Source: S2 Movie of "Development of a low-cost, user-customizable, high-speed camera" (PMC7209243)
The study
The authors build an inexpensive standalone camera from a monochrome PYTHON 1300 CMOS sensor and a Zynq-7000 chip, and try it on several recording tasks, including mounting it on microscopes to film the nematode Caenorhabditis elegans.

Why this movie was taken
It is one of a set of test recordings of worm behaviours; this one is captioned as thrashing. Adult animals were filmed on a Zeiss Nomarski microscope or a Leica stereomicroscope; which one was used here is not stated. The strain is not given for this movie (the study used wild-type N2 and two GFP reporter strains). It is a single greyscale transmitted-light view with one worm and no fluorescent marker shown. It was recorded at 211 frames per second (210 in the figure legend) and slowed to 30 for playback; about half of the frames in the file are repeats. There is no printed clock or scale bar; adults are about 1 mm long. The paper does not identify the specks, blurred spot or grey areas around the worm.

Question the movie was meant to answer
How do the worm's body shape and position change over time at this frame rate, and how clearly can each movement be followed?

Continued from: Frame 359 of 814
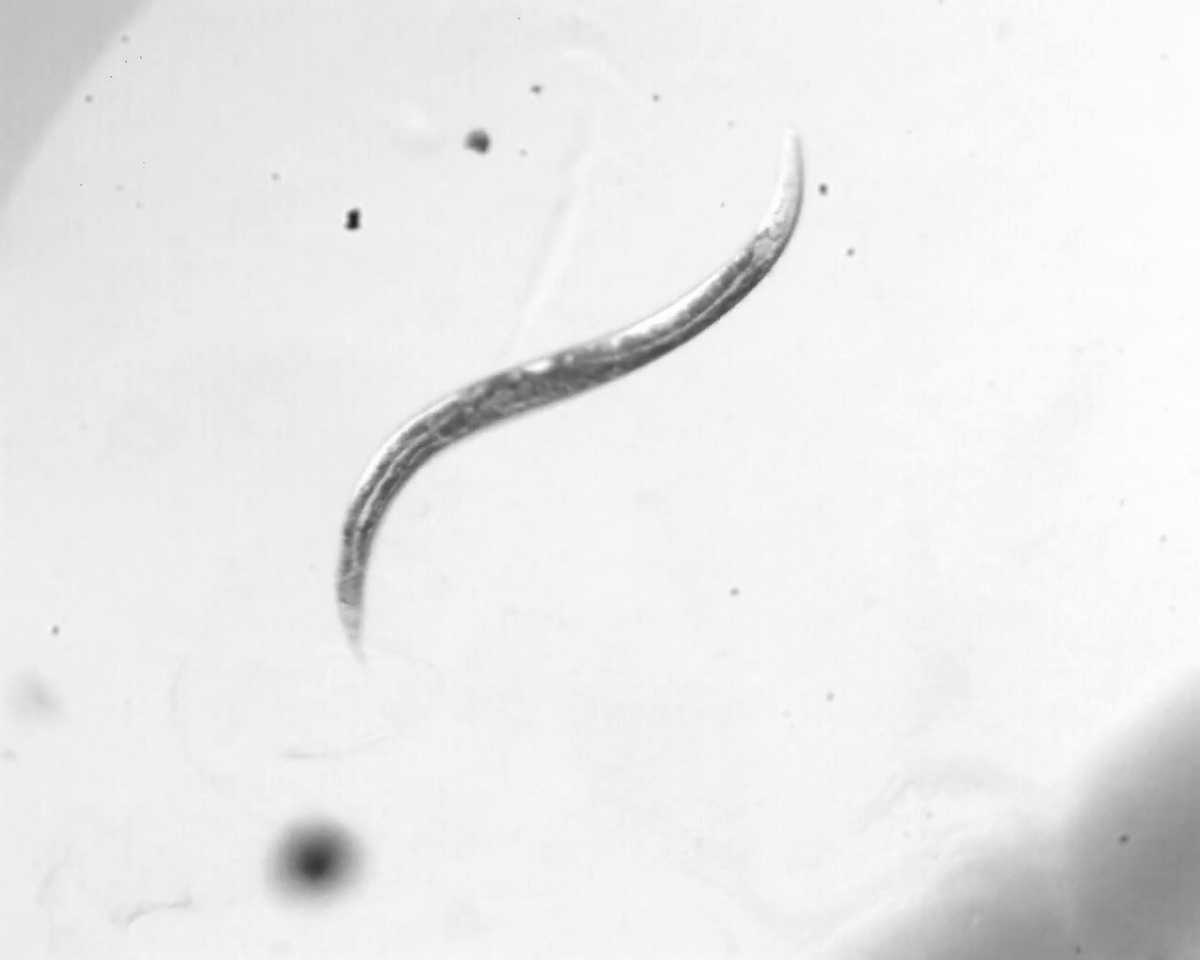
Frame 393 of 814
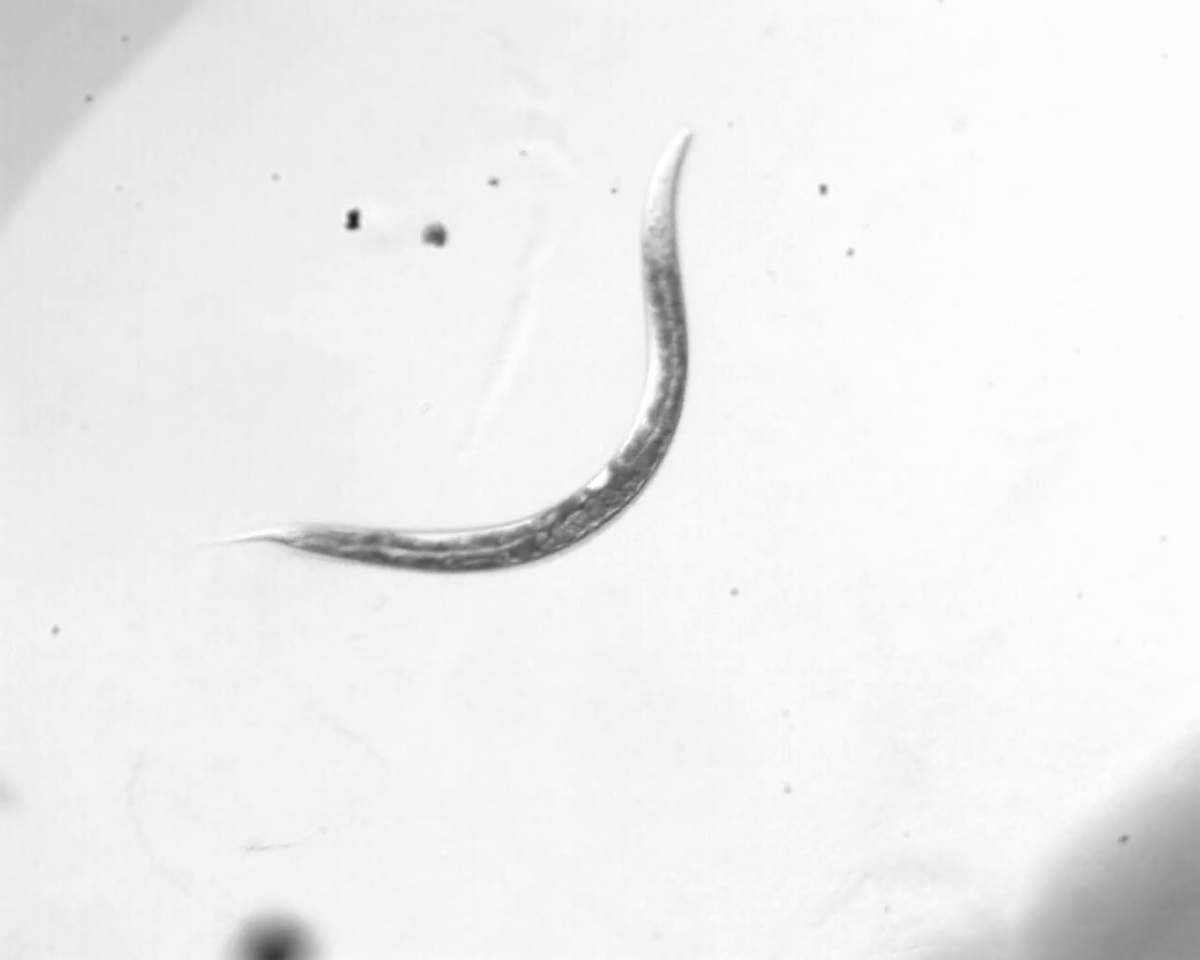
The worm completes the stroke toward the patch-bearing side. Over about 80 ms the anterior bend spreads back through the midbody, so the S becomes a broad C. The point where curvature reverses runs from near the patch into the tail, expelling nearly the last of the opposite bend. Muscle on the patch side (ventral, if this is the vulva) has probably shortened from front to rear while the opposite side relaxed. Only at the end does the head tip, briefly straight, curl the other way.

That is a little under 40% of the body in 80 ms, implying a wave of about 1.3 body lengths, slower in the rear than in front but still longer than the worm. This posture last appeared around frames 265–279, which keeps the period near 0.27–0.30 s, still faster than 2 Hz.

Relative to the sample debris, the tail sweeps about 30% of body length and the head about 15%, while the body as a whole advances about 7%. The tail tip sharpens as its swing slows. The possible eggs keep their place behind the patch, so they are probably internal.

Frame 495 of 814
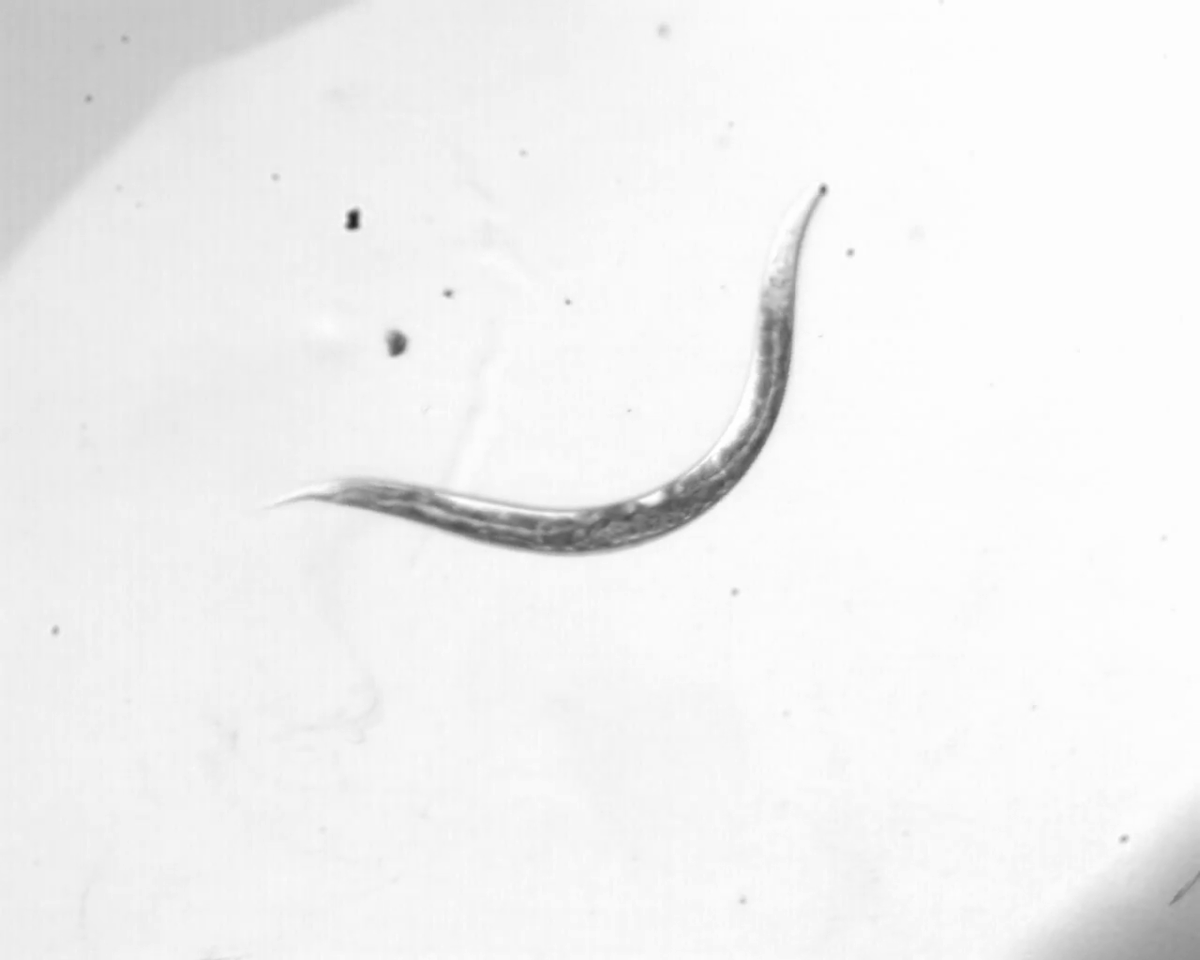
The worm completes most of a swimming cycle, sending a bend down each side in turn. The head curls away from the pale patch first, while the rear keeps the old C. That curl moves through the midbody to become a C with the patch on its outside. The head hooks back before this C has left the rear, and the new patch-side bend then spreads through the front and middle. Two bends again share the body, as expected if head circuits lead and muscle on each side contracts in sequence.

The two halves are not quite equal: the midbody stays bent away from the patch for about 0.14 s and toward it for about 0.12 s. The period is therefore about 0.26 s (3.8 Hz), a little shorter than in the last note.

Against the drifting sample debris, the body advances by nearly a fifth of its length. A small dark centre in the terminal bulb is probably the grinder. The dark point now at the head tip is a fixed optical speck.

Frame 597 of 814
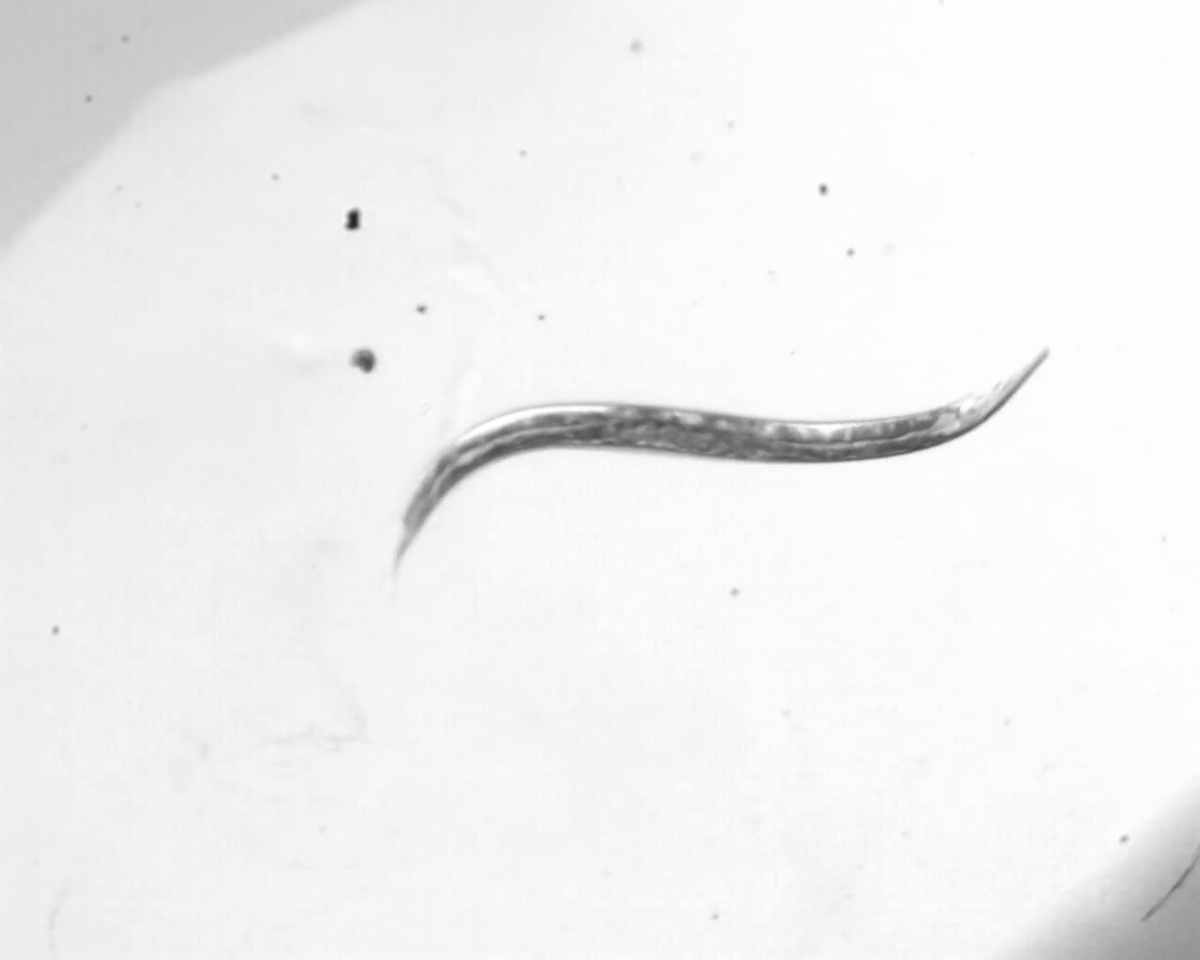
The worm makes about three-quarters to seven-eighths of a stroke, including a deep bend away from the pale patch. The head curls first while the midbody straightens and the rear keeps the old C. The curl then spreads tailward until head and tail lie only about a quarter of a body length apart. Muscle opposite the patch (dorsal, if the patch is the vulva) has probably shortened along most of the body, while its partner relaxed and stretched.

Before the tail finishes curling, the head tip straightens and then hooks back. The C opens from the front as the head sweeps roughly half a body length in 80 ms; patch-side muscle and recoil of the bent cuticle probably both contribute.

The resulting shallow S, reversing near the patch, closely matches frame 359. Two cycles in 0.56 s average 0.28 s (about 3.5 Hz): this stroke, near 0.30 s, is slower than the last because the deeper bend holds the midbody for about 0.18 s. Against the drifting debris, the body advances about a sixth of its length.

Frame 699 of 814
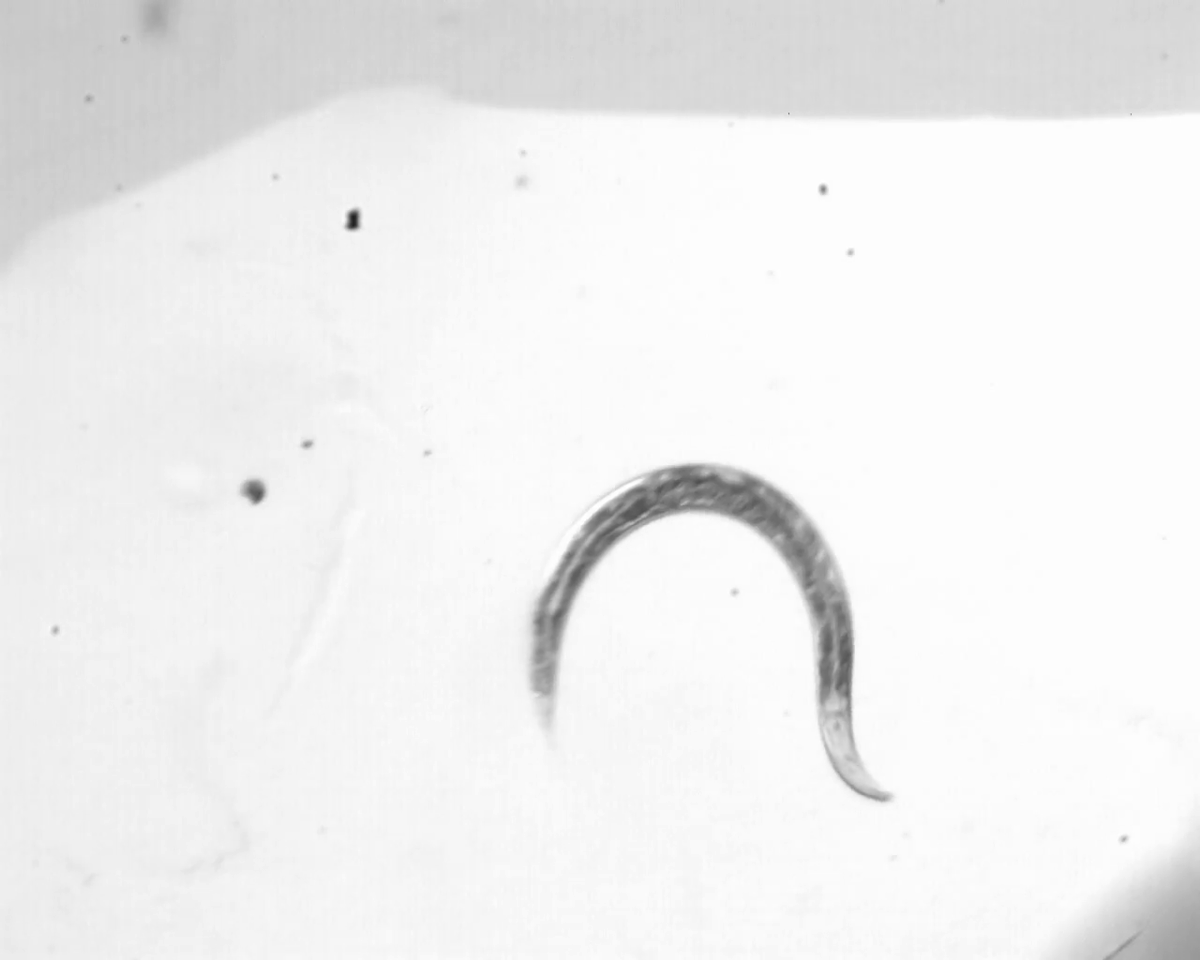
The worm makes about 0.85 of a swimming cycle in 0.24 s. The patch-side bend first slides into the rear, then the head swings about a quarter of a body length in 40 ms and starts the opposite C. That C spreads tailward through the midbody and deepens, so the muscle opposite the patch has probably shortened in sequence. The head tip then hooks back while the rear is still curled, the same overlap of bends as before. A close match to frame 335, three cycles on, gives a period near 0.29 s (about 3.5 Hz).

Against the drifting debris, the body advances roughly a sixth of its length, mostly while the midbody is straightening and re-bending and hardly at all once the C is tight. Thrust therefore probably comes from the travelling wave, not from holding the deep bend. The rear of the body blurs at the end because the sample and tail are both moving fast, so its focus says nothing about depth.

The pale patch is one of several clear areas along its side, and the egg-like bodies fill the middle and far side of the body there. Its identification as the vulva, and hence which side is ventral, remains uncertain.

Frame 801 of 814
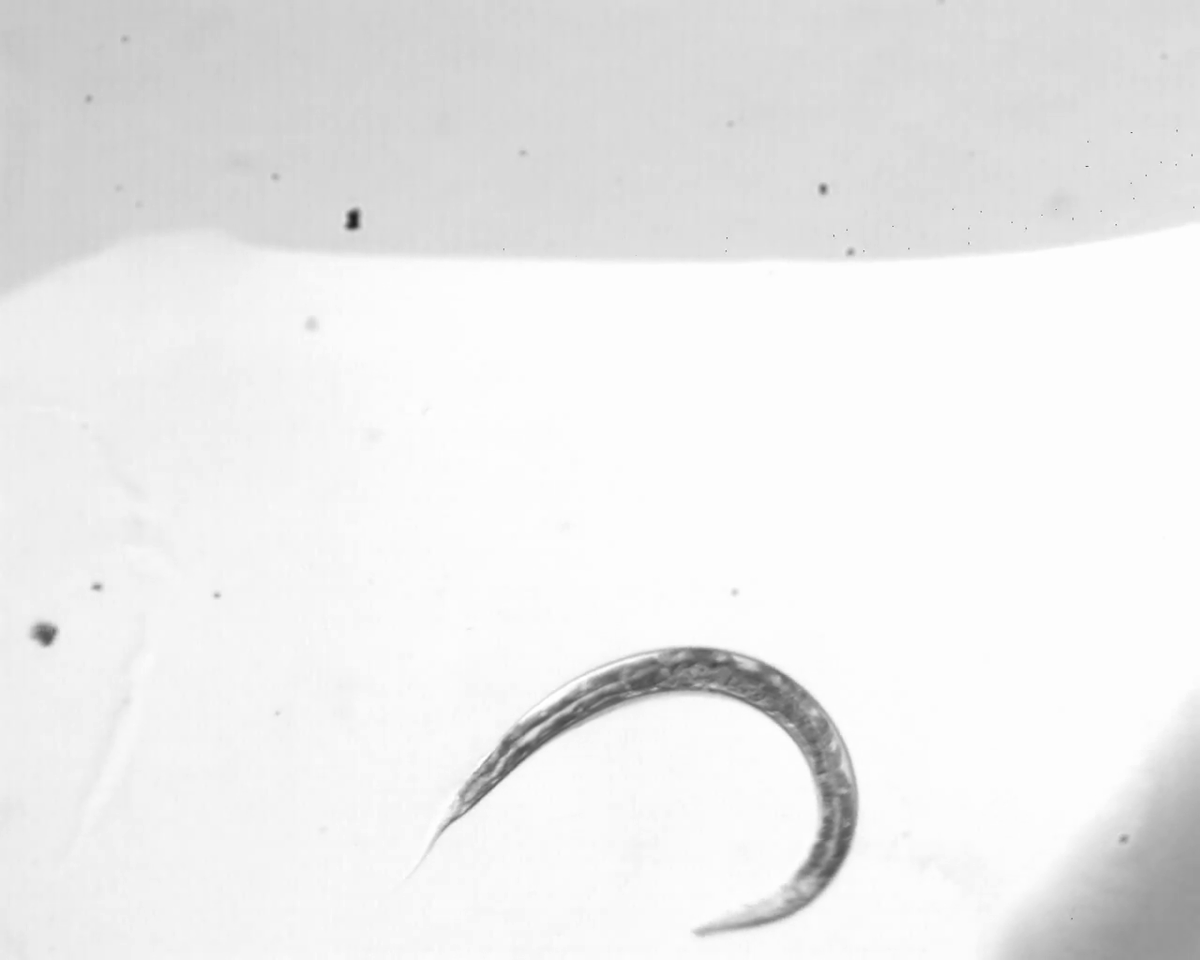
The worm keeps its rhythm to the end of the clip, making about 0.85 of a stroke in 0.24 s. The head hook ending the previous C grows into a patch-side bend that travels rearward and fills the midbody. The head tip then curls back, and the opposite bend follows the same route until only the tail is still nearly straight. The patch-side bend holds the midbody for only about 0.11 s, after about 0.19 s for the deep bend before it, so the period is near 0.30 s. That is within the earlier stroke-to-stroke variation and no clear sign of fatigue.

The bend away from the patch is deeper: it brings head and tail within about 0.4 body lengths, against 0.8 for the patch-side C. Muscle on the two sides probably shortens unequally in this stroke, which could curve the path. Against a dark clump of debris, the body advances about a fifth of its length.

The tail sharpens to a fine whip as it slows, fitting a hermaphrodite. The egg-like bodies span the middle of the body and the inner side of this C, so they cannot by themselves settle which side is ventral.

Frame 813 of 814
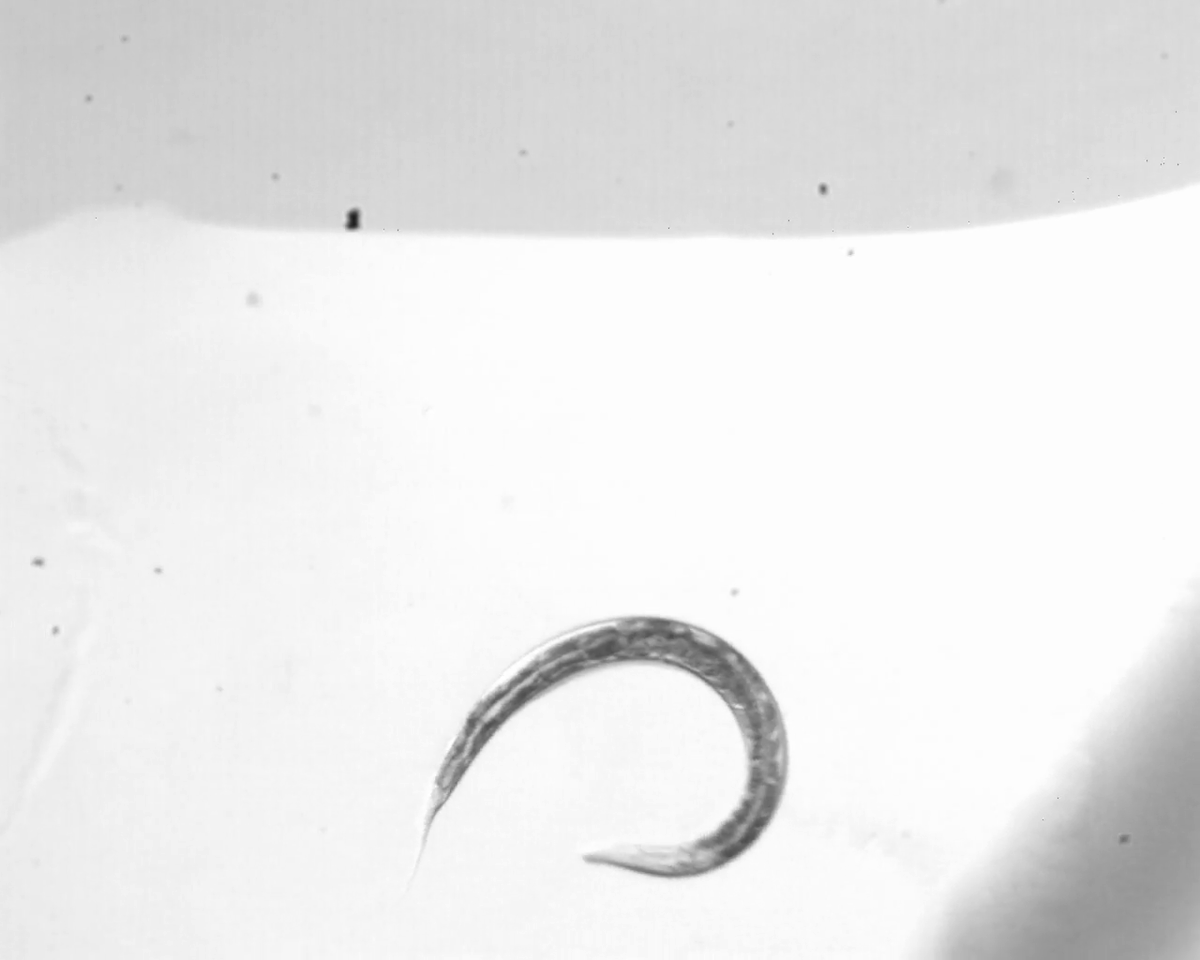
The worm is finishing the bend away from the pale patch as the clip ends. Over about 28 ms, roughly a tenth of a cycle, the C tightens and its rear arm swings inward, so the gap between head and tail falls from about a third to a fifth of body length. Muscle on the inner side (opposite the patch) is probably still shortening as contraction reaches the rear, while the outer side stretches.

Corrected for the drift of the sample debris, head and tail tips each swing only about 8–10% of body length, roughly half as fast as the head moved when the last such bend began. The body as a whole barely advances, which again links thrust to the travelling wave more than to this tightening phase. Cuticle stiffness and body pressure probably help slow the bend near its limit. The head tip is nearly straight, with no counter-hook yet, so the next reversal isn't captured.

This is the deepest bend of the clip, so the worm's bias away from the patch side is now at its strongest.

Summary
The worm swam forward throughout the roughly 1.9 s clip, completing about seven strokes. Each bend began at the head and travelled to the tail as a wave about 1.6 body lengths long, and the head usually curled the other way before the old bend had left. Matching shallow S postures at about 0, 0.85 and 1.41 s (frames 1, 359 and 597) give a mean period near 0.28 s (about 3.5 Hz), if half the frames are repeats. Between them the body passed through broad C-bends to either side, toward the pale midbody patch at 0.61 s (frame 257) and away from it at 1.93 s (frame 813).

From other work, head circuits and stretch feedback pass contraction along one side's muscle while the other side relaxes; the pressurised, elastic body helps it straighten. The order of bends fits this, though the movie shows neither neural nor muscle activity. Relative to sample debris, the worm gained about a quarter of its length per stroke (0.20–0.28), probably because the rearward wave pushes liquid back. Single strokes took 0.26–0.30 s with no clear slowing.

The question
The movie answers clearly for body shape and partly for position. Each stroke spans about 60 distinct images, so head reversal, neck curl, midbody bend and tail release can be followed in order. Frames 257–279 show the next bend starting while the old one persists; 335–393 show a C becoming an S and then the opposite C; 801–813 show a bend slowing as it tightens.

Position is harder. The sample drifts, probably with the stage, so advance must be measured against debris, not the fixed optical specks. The head tip briefly leaves the view (around frames 161–167, 231–259 and 779–793), and there is no scale bar or clock. The tail tip blurs when it moves fast (frames 279, 359, 699) and is sharp when it slows (frames 333, 445, 623), so exposure time limits the fastest movements and the blur gives no evidence of out-of-plane swimming.

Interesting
1. The worm's path turns. In matching S postures (frames 1, 359, 597) the head–tail axis rotates about 10° over three strokes, then about 30° over two, away from the patch side. Debris does not rotate, so I am fairly confident. Bends away from the patch are deeper and last longer from the first strokes (about 0.15 s against 0.12 s at midbody), and the imbalance roughly doubles in the last strokes, when the turn is faster. This suggests unequal bending steers the worm, which is less certain. Test: track curvature and heading over many strokes, with the vulva identified to settle dorsal and ventral.

2. The stroke, about 3.5 Hz, exceeds the typical 2 Hz, and its gain is large: one study of worms in bulk liquid reports 1.5 Hz and a speed amounting to about a tenth of a body length per stroke (PMC2430527). An error in the time base could explain the rate but not the gain per stroke. Temperature, arousal or strain could raise the rate; a thin liquid film or nearby surface might improve grip. Confidence is moderate. Test: film timestamped N2 worms at controlled temperature in films of known depth.

3. Forward motion comes in two pulses per stroke. Averaged over six strokes, the body moves at over 1 body length per second while the midbody straightens between bends, but only about 0.2 in the C away from the patch and 0.5 in the C toward it. The wave passing along the body, not the held bend, therefore probably makes the thrust; confidence is fairly high. Test: add tracer beads and compare liquid flow with bend phase.

